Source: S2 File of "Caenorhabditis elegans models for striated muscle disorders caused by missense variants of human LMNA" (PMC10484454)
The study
The authors edit missense variants of the human lamin gene LMNA into the worm's single lamin gene, lmn-1, and test fertility, swimming, nuclear migration and nuclear shape.

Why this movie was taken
It is an example from the swimming assay. L4 stage animals homozygous for lmn-1(Y59C), the counterpart of human LMNA p.Y45C (linked to skeletal and cardiac muscle disease), were put on an unspotted agar plate flooded with M9 buffer and filmed for 30 s at 30 fps with a smartphone on a light microscope eyepiece. The video was background-subtracted and binarized: worms are white on black, with no fluorescent marker. Small white specks are not explained in the paper. Grey text is from the Fiji wrMTrck plugin: a track number, then "b" and the running count of body bends. A label need not mean a whole worm. Single panel; no scale bar or clock. About half of the file's frames seem to be repeats.

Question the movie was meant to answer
How do lmn-1(Y59C) homozygotes move in liquid over 30 s, and how much do individuals differ?

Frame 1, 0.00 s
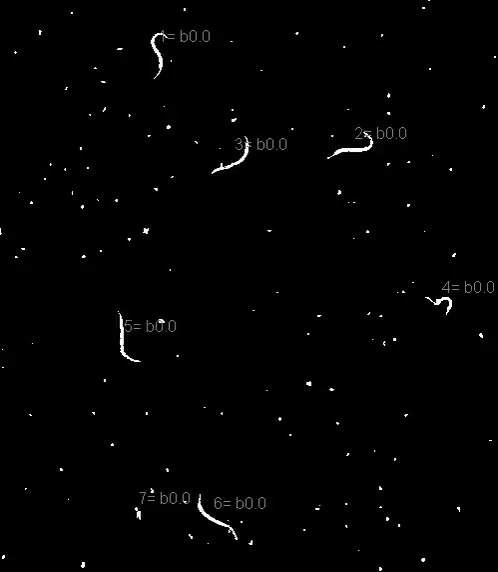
Each L4 worm swims by bending its body from side to side as its dorsal and ventral body-wall muscles shorten alternately. In wild-type *C. elegans*, cholinergic motor neurons excite the muscle on one side while GABAergic neurons relax the opposite side, and in liquid this gives C-shaped thrashes at roughly one to two cycles per second. The sarcomeres pull through dense bodies on the hypodermis and cuticle, so force becomes curvature. Contraction also strains the muscle nuclei, which the lamina, built from the worm's only lamin, LMN-1, helps to support. Y59C changes that protein in every tissue, so the assay tests whether neuromuscular output suffers, but it cannot by itself tell a muscle fault from a neuronal or developmental one.

Six worms are caught in different postures, so they are not bending in step. Worm 1 holds an S-shape with opposite bends along its body, worms 2 and 3 curve mostly toward one end, worm 5 is straight except for one bent end, worm 6 is gently curved, and worm 4 looks tightly folded. Track 7 marks a fragment too small to be a whole worm. These muscles can clearly hold curvature, but with every count at zero, one posture cannot separate active swimming from a slow or stalled bend.

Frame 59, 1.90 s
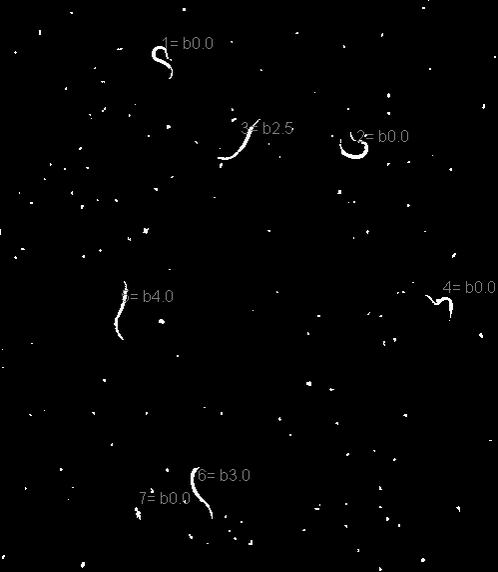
Three of the six mutants swim rhythmically, and the other three do not. In worms 5, 6 and 3, opposing body-wall muscles alternate, reversing the curvature and reaching 4.0, 3.0 and 2.5 counted bends in 1.9 s. Worm 5's roughly two counts per second suggests that Y59C does not abolish fast contraction, relaxation or alternation. Worms 5 and 6 also move forward by around half a body length, so their bending generates thrust.

Worm 1 is active despite its zero count: it winds into a closed ring by 0.62 s and stays coiled for about a second, then one end extends out of the ring while the rest stays looped. Such curvature requires strong one-sided shortening, so simple weakness is unlikely. A deep turn, which in wild-type worms passes through coils like this (PMC5030097), fits at least as well as a failure to switch sides. Worm 2 slowly deepens its bend into a C without reversing it, so prolonged drive to one side or slow relaxation is possible there. Worm 4's middle stays folded while one hooked end slowly straightens. Track 7 does not move, consistent with debris.

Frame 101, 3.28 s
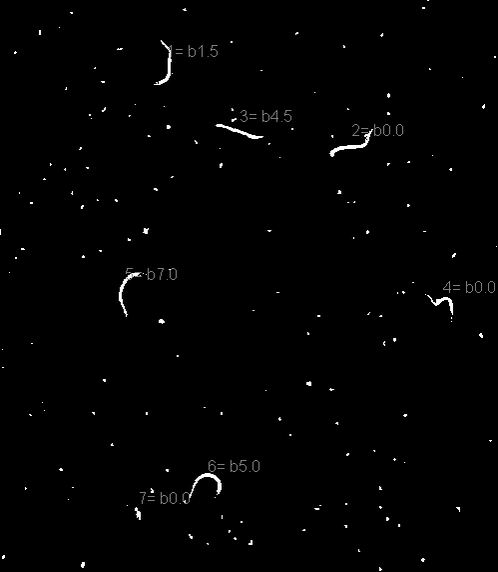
Worms 1 and 2 are leaving their one-sided contraction, so their switching between sides is delayed or slow, not absent. Worm 1 unwinds, forms a shallow C by 2.59 s and bends toward the opposite side by 3.28 s, its count rising to 1.5. Worm 2 relaxes its C from one end, and that end then curls the other way while the other stays hooked, leaving an S. Its opposing muscles are therefore active despite a zero count, which probably misses bends confined to one end.

Worm 5 reverses curvature about every 0.23 s, with each reversal adding 0.5, so a full cycle runs at about 2.2 per second, near wild-type rates reported elsewhere. Worms 3 and 6 each gain 2.0, but worm 3 stays nearly straight from 2.59 to 2.82 s before bending again, perhaps a lapse in motor drive. Worm 4 remains folded through its middle, though the end that was opening is now straight.

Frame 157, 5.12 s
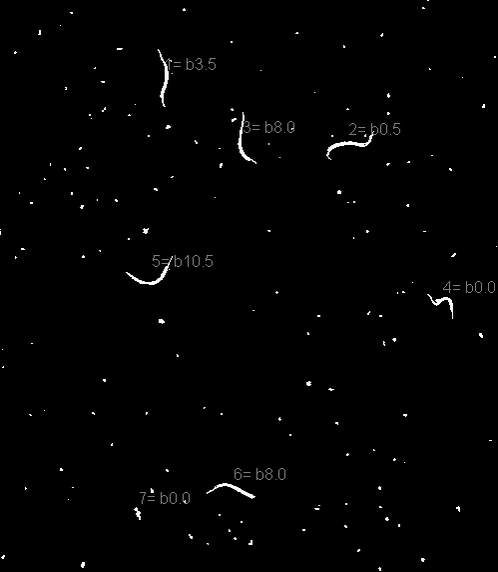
Worm 1 has recovered into rhythmic swimming, so its early coil was a passing motor state, not a lasting inability to relax one side. Its body bends one way at 4.20 s and the other by 4.50 s, adding 2.0 counts in 1.84 s, still slower than worms 3 and 5 (3.5 each). Worm 6 alternates steadily, with opposite arcs about every 0.3 s, or roughly 1.6 cycles per second. Worm 3 has resumed strong bending and swung its body by about a right angle, probably because unequal bends steer it; its earlier pause was therefore brief.

Worm 2 shows a regional deficit: one end slowly curls one way, then the other and back, while the opposite end stays hooked. Its muscle can alternate locally, but the wave does not spread along the body, which could reflect weak motor coupling, stiff muscle or an end caught on the agar. Worm 4 keeps its folded shape; these silhouettes cannot tell paralysis from death or a non-worm object.

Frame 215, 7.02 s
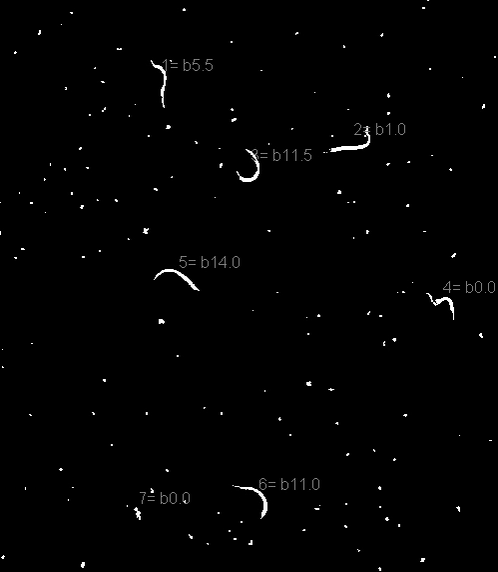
The mutants now separate by how well their bends become thrust. Worms 3 and 5 keep alternating opposing muscles at about 1.8 counted bends per second, and both travel roughly half a body length. Worm 5 has sustained nearly this pace since the start, so its muscle shows no obvious fatigue over 7 s. Worm 6 advances too, but its leading, blunter end, probably the head, keeps curling to one side until the body is a nearly closed hook by 5.97 s. It is open again by about 6.17 s and points in a new direction, so this was probably a deep turn with quick release.

Worm 1's rhythm lapses: its strong bend at 5.45 s fades to a nearly straight body by 6.40 s. Bending then restarts at the opposite, thinner end and begins to run toward the blunter one, with little travel, as a switch to backward swimming would produce. In worm 2, a bend at the blunter end moves toward mid-body and fades by about 6.2 s, while the thin end stays bent and sharpens. A wave therefore does spread along its body, but slowly, which fits weak motor drive, slow relaxation or mechanical restraint. Worm 4 remains folded.

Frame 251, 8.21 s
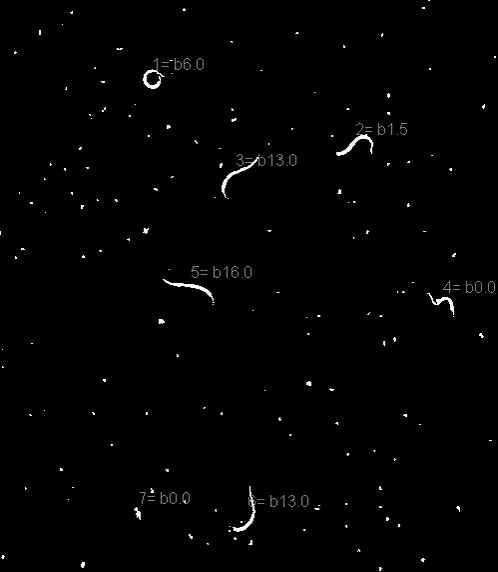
Worm 1 coils after bending in reverse order. The bend that began at its thinner end, probably the tail, runs toward the blunter end while the thin end hooks the opposite way by 7.42 s. From about 7.9 s the blunter end curls in, and the body is a closed ring by 8.14 s. In wild-type worms, a reversal followed by a deep turn is a standard way to change heading (PMC4653917, PMC5030097), which fits better than weakness or failed relaxation, although a bias in motor drive cannot be excluded.

Worm 2 also carries bends slowly from its thin end. The sharp bend near its hooked end moves toward mid-body over about a second, while the freed end curls the opposite way. Coupling along its body therefore works, and that end is not permanently caught.

Worm 3 holds a deep hook until about 7.3 s, then bends the other way. Worms 5 and 6 each add 2.0 bends in 1.19 s, and worm 3 adds 1.5. Worm 5 holds one arc from 7.22 to 7.42 s, then alternates rapidly again, so this looks like a lapse in rhythm rather than fatigue. Worm 4 remains folded.

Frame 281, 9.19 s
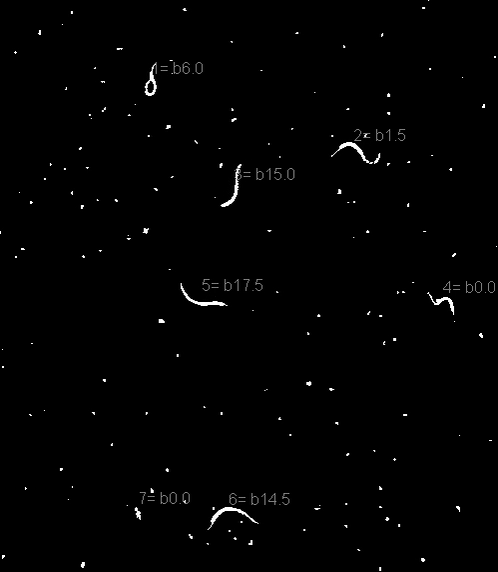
Worm 1 appears to be completing its turn. The ring stays closed and tightens slightly until about 8.6 s, then one end emerges and extends, while the rest is still a small loop at 9.19 s. The emerging end is probably the head sliding past the body, as in wild-type omega turns (PMC5030097), so the late opening of the other end need not mean faulty relaxation, although slow regional relaxation could look similar.

Worm 2 now carries a complete slow wave: its main bend moves away from the formerly hooked thin end toward the blunter end, as an opposite bend forms behind it. This thin-to-blunt order is what backward movement would produce. Several bends at once and this low speed resemble the crawling gait known in wild type, so contact with the agar or a thin liquid film could contribute, besides weak drive. Its count stays at 1.5 despite this activity.

Worm 3 passes through a moderate arc at 8.60 s, is nearly straight by 8.70 s, then reverses about every 0.2 s, so its muscles can contract and relax quickly after a lapse. Worms 5 and 6 keep alternating, each adding 1.5 bends. Worm 4 remains folded.

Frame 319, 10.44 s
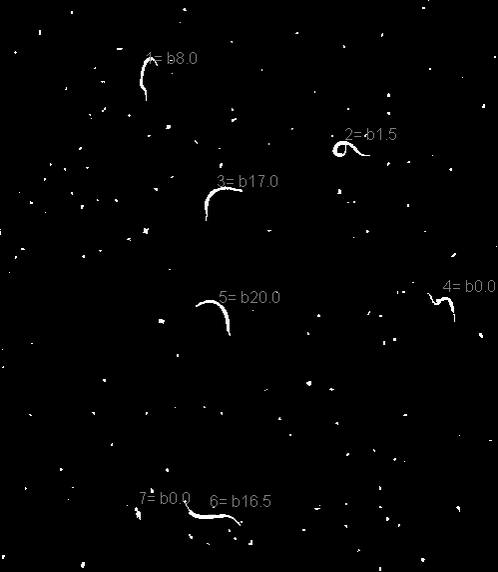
Worm 2 follows its thin-to-blunt wave with a tight coil: muscles along one side of the blunter end, probably the head, keep shortening from 9.62 s until that end closes into a loop by 10.44 s, while the thin end uncurls. Relaxation and contraction therefore proceed together in different regions. Worm 1 showed the same order, a reversed wave and then a coil, so a deliberate deep turn is now the leading explanation, although prolonged motor drive or delayed relaxation could also produce it.

Worm 1 finishes releasing its coil by about 9.8 s, stays nearly straight through 10.24 s, then hooks the end that left the ring first. It gains 2.0 counts without a clear whole-body reversal, as many as worms 3 and 6, so its count overstates effective thrashing, while worm 2's unchanged 1.5 understates activity.

Worm 5 still alternates at about 2 counts per second, and worms 3 and 6 at about 1.6, without obvious fatigue. Worm 4 remains folded.

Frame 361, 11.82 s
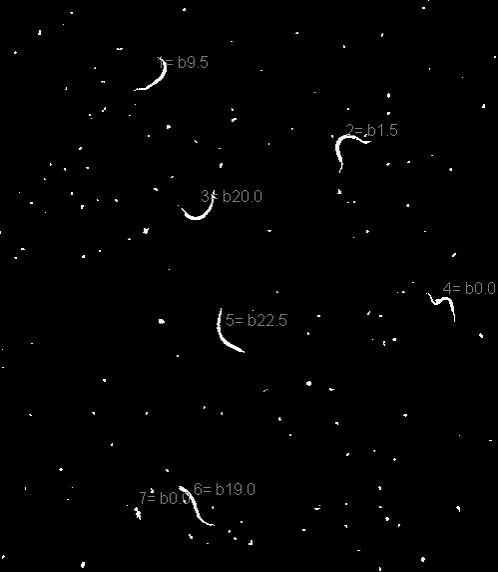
Worm 2 releases its coil slowly and from the tip. The loop stays closed until about 10.9 s, then the coiled end opens and extends over roughly 0.9 s, leaving a broad hook still bent to the same side. That blunter end now points in a new direction, which supports a slow turn. Worms 3 and 5, with the same genotype, can reverse completely within 0.23 s, so Y59C does not impose a uniformly slow relaxation on muscle. A slow turn, prolonged motor drive or damage that varies between individuals fits worm 2 better.

Worm 3 alternates at about 2 cycles per second until 11.1 s and shows no fatigue. Its counter adds 3.0, slightly more than its clear reversals, because its rhythm breaks briefly near 11.4 s. Worm 5 gains 2.5 because it deepens one arc from 11.36 to 11.59 s instead of reversing, another brief lapse like that near 7.3 s. Worm 6 alternates steadily and also gains 2.5. Worm 1 hooks one end again at 11.13 s, then forms an opposite whole-body arc by 11.82 s, so both sides remain usable but switching is slow. Worm 4 remains folded.

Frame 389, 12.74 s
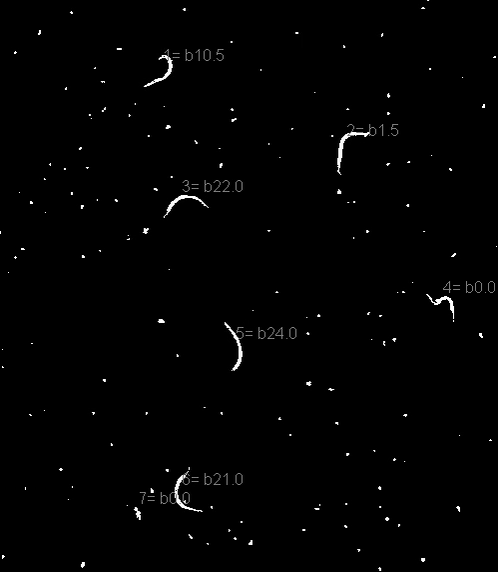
Worm 1 relaxes and then re-contracts the same side, so its drive still looks biased. Its arc fades to a nearly straight body by 12.28 s, then one end hooks the same way again from 12.57 s. Its count gains 1.0 without a clear reversal. Worm 2's muscles mostly hold: one limb straightens, leaving a single right-angle bend that barely shifts.

Worm 6 quickens, repeating the same arc at about 11.95 and 12.47 s, roughly 1.9 cycles per second. Worm 5 bends more deeply but more slowly, passing from a near-closed C at 12.11 s through an S to the opposite C at 12.44 s. That S shows curvature travelling along its body, which fits coupling between neighbouring motor segments.

Worm 3 slows: one visible cycle, 12.11 to 12.74 s, gives about 1.6 per second but adds 1.5 counts. Individual differences therefore rest more safely on posture than on counts. Worm 4 remains folded.

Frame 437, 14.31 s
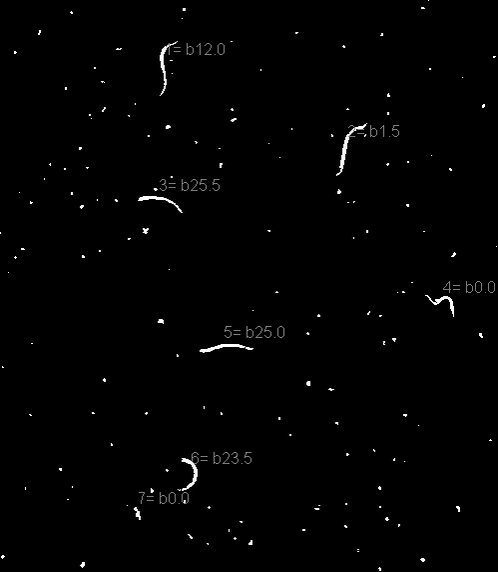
Worm 5, until now a strong swimmer, interrupts its rhythm with a deep coil. Muscle along one side keeps shortening, closing the body into a tight ring by 13.26 s. It then unwinds from the end that curled in first and is almost straight by 13.79 s, its long axis now turned. A C to the same side follows, and its count rises by only 1.0. As with worm 6 near 6 s, coiling is not confined to poor swimmers, which strengthens the deliberate-turn explanation, though a transient motor bias remains possible. It opens in about half a second, faster than worm 1's coils, so coil duration may separate individuals better than coiling itself.

Worm 1 repeats the same-sided C at 13.00 and 14.05 s, with only S-shaped postures as opposing bends, so its drive is slow and biased. Worm 3 reverses about every 0.2 to 0.26 s for much of the interval, with a lapse near 13.6 s, and worm 6 about every 0.3 s, near 1.7 cycles per second. Worm 2 briefly curls its blunter end near 13.7 s, then relaxes into a shallow S; worm 4 remains folded.

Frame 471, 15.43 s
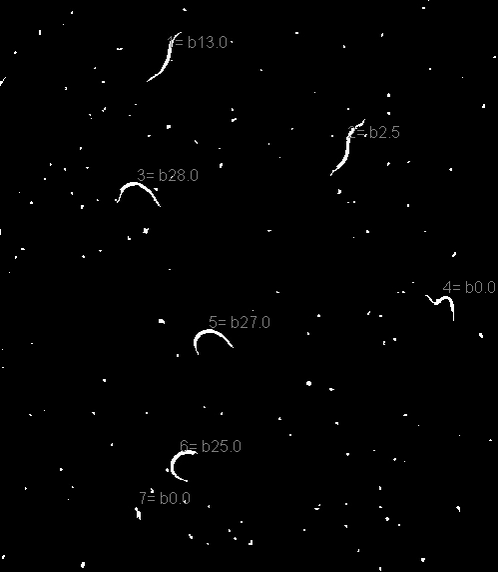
Worm 5 returns to alternating its opposing muscles after its deep coil. It passes from a U at 14.51 s to the opposite arc by 14.87 s, then through a shallow U at 15.23 s and back by 15.43 s, about 1.8 cycles per second. The coil was therefore a transient state, more like a turn than lasting muscle failure.

Worm 6 alternates at a similar pace until 15.07 s, then holds curvature to one side. Its leading, blunter end hooks by 15.23 s and reopens while the bend deepens toward the other end, suggesting a wave travelling backward through coupled motor segments, possibly during a turn. Worm 3 advances while an S at 14.87 s separates two opposite arcs.

Worm 1 now contracts strongly on the side that gave only S-shaped bends just before. Its deep hook at about 14.87 s curves opposite to its C shapes of 13.00 and 14.05 s, and a shallower bend to the former side follows by 15.30 s. Its one-sided bias was therefore temporary, and both sets of muscles can shorten fully. Worm 2 slowly forms an opposite bend in its formerly straighter half; its count finally rises, by 1.0, without a thrash. Worm 4 remains folded.

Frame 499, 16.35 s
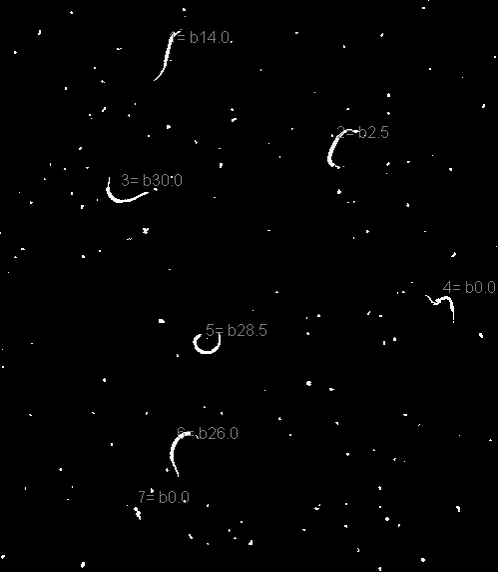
Worm 1 keeps alternating both sides. Its hook at 15.72 s gives way to an opposite whole-body C by about 16.1 s, which relaxes almost straight by 16.35 s. Both sides contract strongly, so its earlier bias was an episode rather than a fixed weakness of one side. At about 0.4 s per reversal, it is still slow, roughly half the pace of the best swimmers.

Worm 5 repeats the same-sided U at 15.72 and 16.18 s with only a shallow S between, then keeps shortening that side into a nearly closed ring by 16.35 s. This second deep coil in about 3 s again fits a turn or a transient motor bias.

Worm 6 slows to one cycle in roughly 0.9 s. It holds its opposite arc until 16.05 s, then the bend shifts toward its trailing end as the leading end reverses. Worm 3 flattens around 15.89 s, but switches from arch to U within about 0.2 s afterward, so its speed is intact. Worm 2 slowly curls one end over, converting its S into a C without any added count. Worm 4 remains folded.

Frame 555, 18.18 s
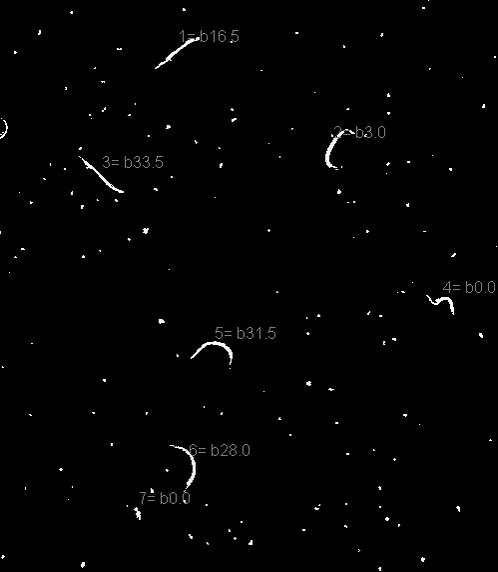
Worm 6 coils again, as it did near 6 s, so closed or nearly closed coils have appeared in four of the five active mutants, good swimmers included. Its blunter end curls toward the side already bending and nearly closes the body by 16.64 s. That end leaves the ring by about 16.9 s pointing nearly opposite to its former direction, and the remaining arch gives way to a bend to the other side by 17.26 s. Bends then alternate with a cycle of about 0.6 s. Worm 5 tightens its ring, then unwinds by 16.97 s with its blunter end also facing the other way, and bends strongly the opposite way by 17.26 s. Quick release with reorientation fits deep turns better than impaired relaxation, although a brief motor bias remains possible.

Worm 3 keeps alternating opposing muscles and travels about half a body length, with no sign of fatigue. Worm 1 hooks the same way at 16.64 and 17.56 s; its opposing bends between are shallower and mostly S-shaped, so its slow rhythm continues with one side stronger. In worm 2, one end reverses into an S by 17.26 s and curls back by 17.89 s while the other stays hooked: local alternation without a thrash. Worm 4 remains folded. An unlabelled curved body, probably another worm, appears at the field edge.

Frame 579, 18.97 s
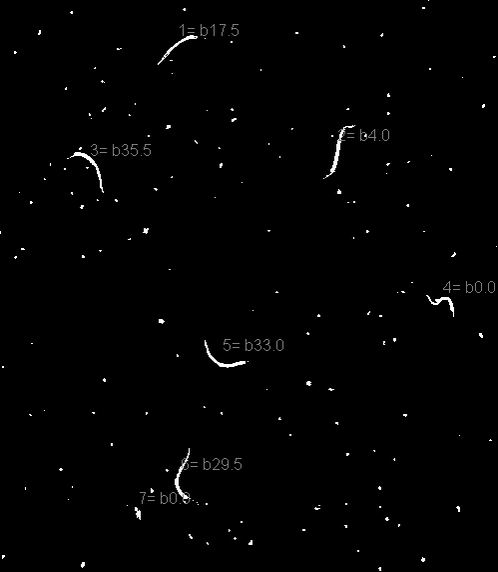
Worms 5 and 6 settle back into a regular swimming rhythm after their coils, which supports reading the coils as passing turns. Each goes through opposite arcs at 18.18, 18.45, 18.71 and 18.97 s, about 1.9 cycles per second. Between the arcs each forms an S, with the new bend starting at one end while the old one fades at the other. The bends start at the blunter end, and both worms edge toward that end, so it is probably the head. This is what a head-to-tail wave through coupled motor segments should produce.

Worm 3 is faster still, about 2.3 cycles per second, and flips from U to arch within 0.13 s, so contraction and relaxation both remain quick. Worm 1 only flexes one end repeatedly, gaining 1.0 count without reversing. Worm 2 holds its C, then opens one end from 18.71 s and reverses it slightly by 18.97 s. That switch is quicker than its earlier ones, so its slowness is not fixed. Worm 4 remains folded, and the unlabelled body has left the field.

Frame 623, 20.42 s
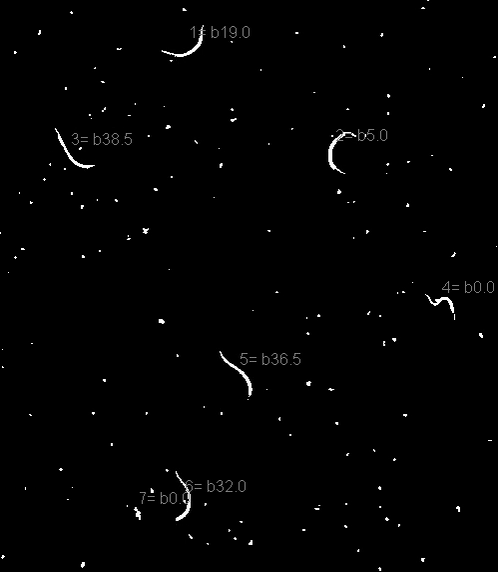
Worm 1 breaks out of its one-ended flexing with a whole-body reversal. It stays gently arched or nearly straight until 19.92 s. One end then bends the opposite way by 20.19 s, and the bend deepens along the body into a U by 20.42 s. Its opposing muscles and the coupling between segments therefore still work, so intermittent drive fits better than fixed weakness.

Worm 2 switches one end from an S into a C between 19.20 and 19.46 s, deepens it, then holds it almost still for about 0.7 s. Switching can be quick, and what it lacks is an immediate opposite contraction. Sustained motor drive or mechanical restraint remain possible.

Worms 3, 5 and 6 gain 3.0, 3.5 and 2.5 counts without obvious fatigue. Worm 3 makes opposite arcs about every 0.25 s late in the interval. Worms 5 and 6 pass through repeated S-shapes and advance roughly a third to half a body length, as expected if staggered contraction along the body produces thrust. Worm 4 remains folded.

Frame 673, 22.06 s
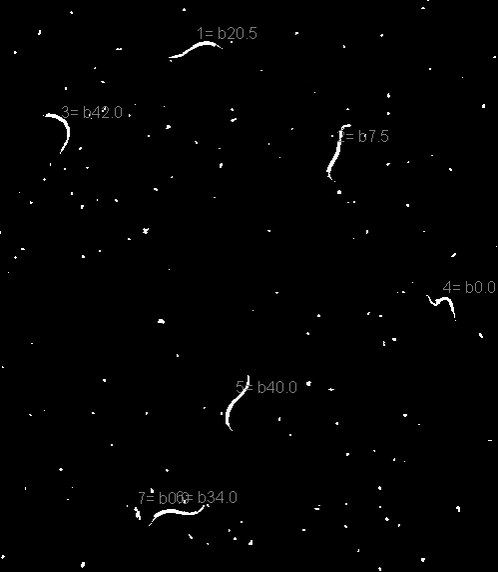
Worm 6 reorients through a deep one-sided contraction, direct support for reading such bends as turns. Its muscles alternate until 20.97 s, then the same side keeps shortening into a hook by 21.24 s. The body opens by 21.50 s nearly at right angles to its former axis and bends to that side again at 21.79 s. The quick release argues against stuck contraction.

Worm 1 now alternates steadily: U at 20.42 s, arch at 20.97 s, U at 21.50 s and arch with an S by 22.06 s, about 0.9 cycles per second. For once its count, up 1.5, agrees. Its motor circuit can hold a rhythm, at about half the pace of worms 3 and 5.

Those two gain 3.5 each without obvious fatigue, and worm 5 advances about half a body length. Worm 2 relaxes its C, and one end swings to the opposite side by 21.24 s and begins curling back by 22.06 s, while the other stays hooked. Its 2.5 added counts reflect local flexing rather than thrashes. Worm 4 remains folded.

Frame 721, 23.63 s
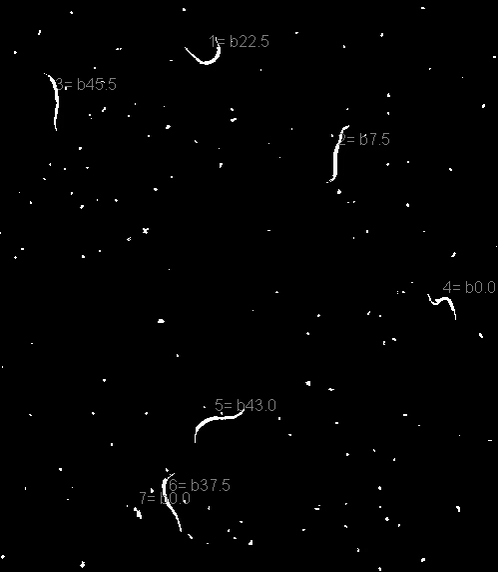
Worm 6 makes another sharp turn by letting one side's muscles keep shortening: a U at 22.32 s closes into a near-ring by 22.58 s. It opens by 22.84 s, bends the opposite way by 23.11 s and ends roughly perpendicular to its starting axis. Rapid release followed by opposite contraction again fits a turn better than impaired relaxation.

Worm 1 sustains its slow rhythm, passing from U at 22.58 s to arch at 23.11 s and back to U by 23.63 s, about 1 cycle per second. The U is consistently deeper, so some bias may persist within the rhythm.

Worm 2's freer end deepens its curl until 23.11 s, then reverses by 23.63 s, completing a cycle of roughly 2.4 s since 21.24 s. That pace resembles wild-type crawling, so a crawl-like motor state or agar contact remains plausible; its count misses this activity entirely.

Worm 5 alternates about every 0.26 s and, like worm 3, advances roughly half a body length, with no obvious fatigue. Worm 4 remains folded.

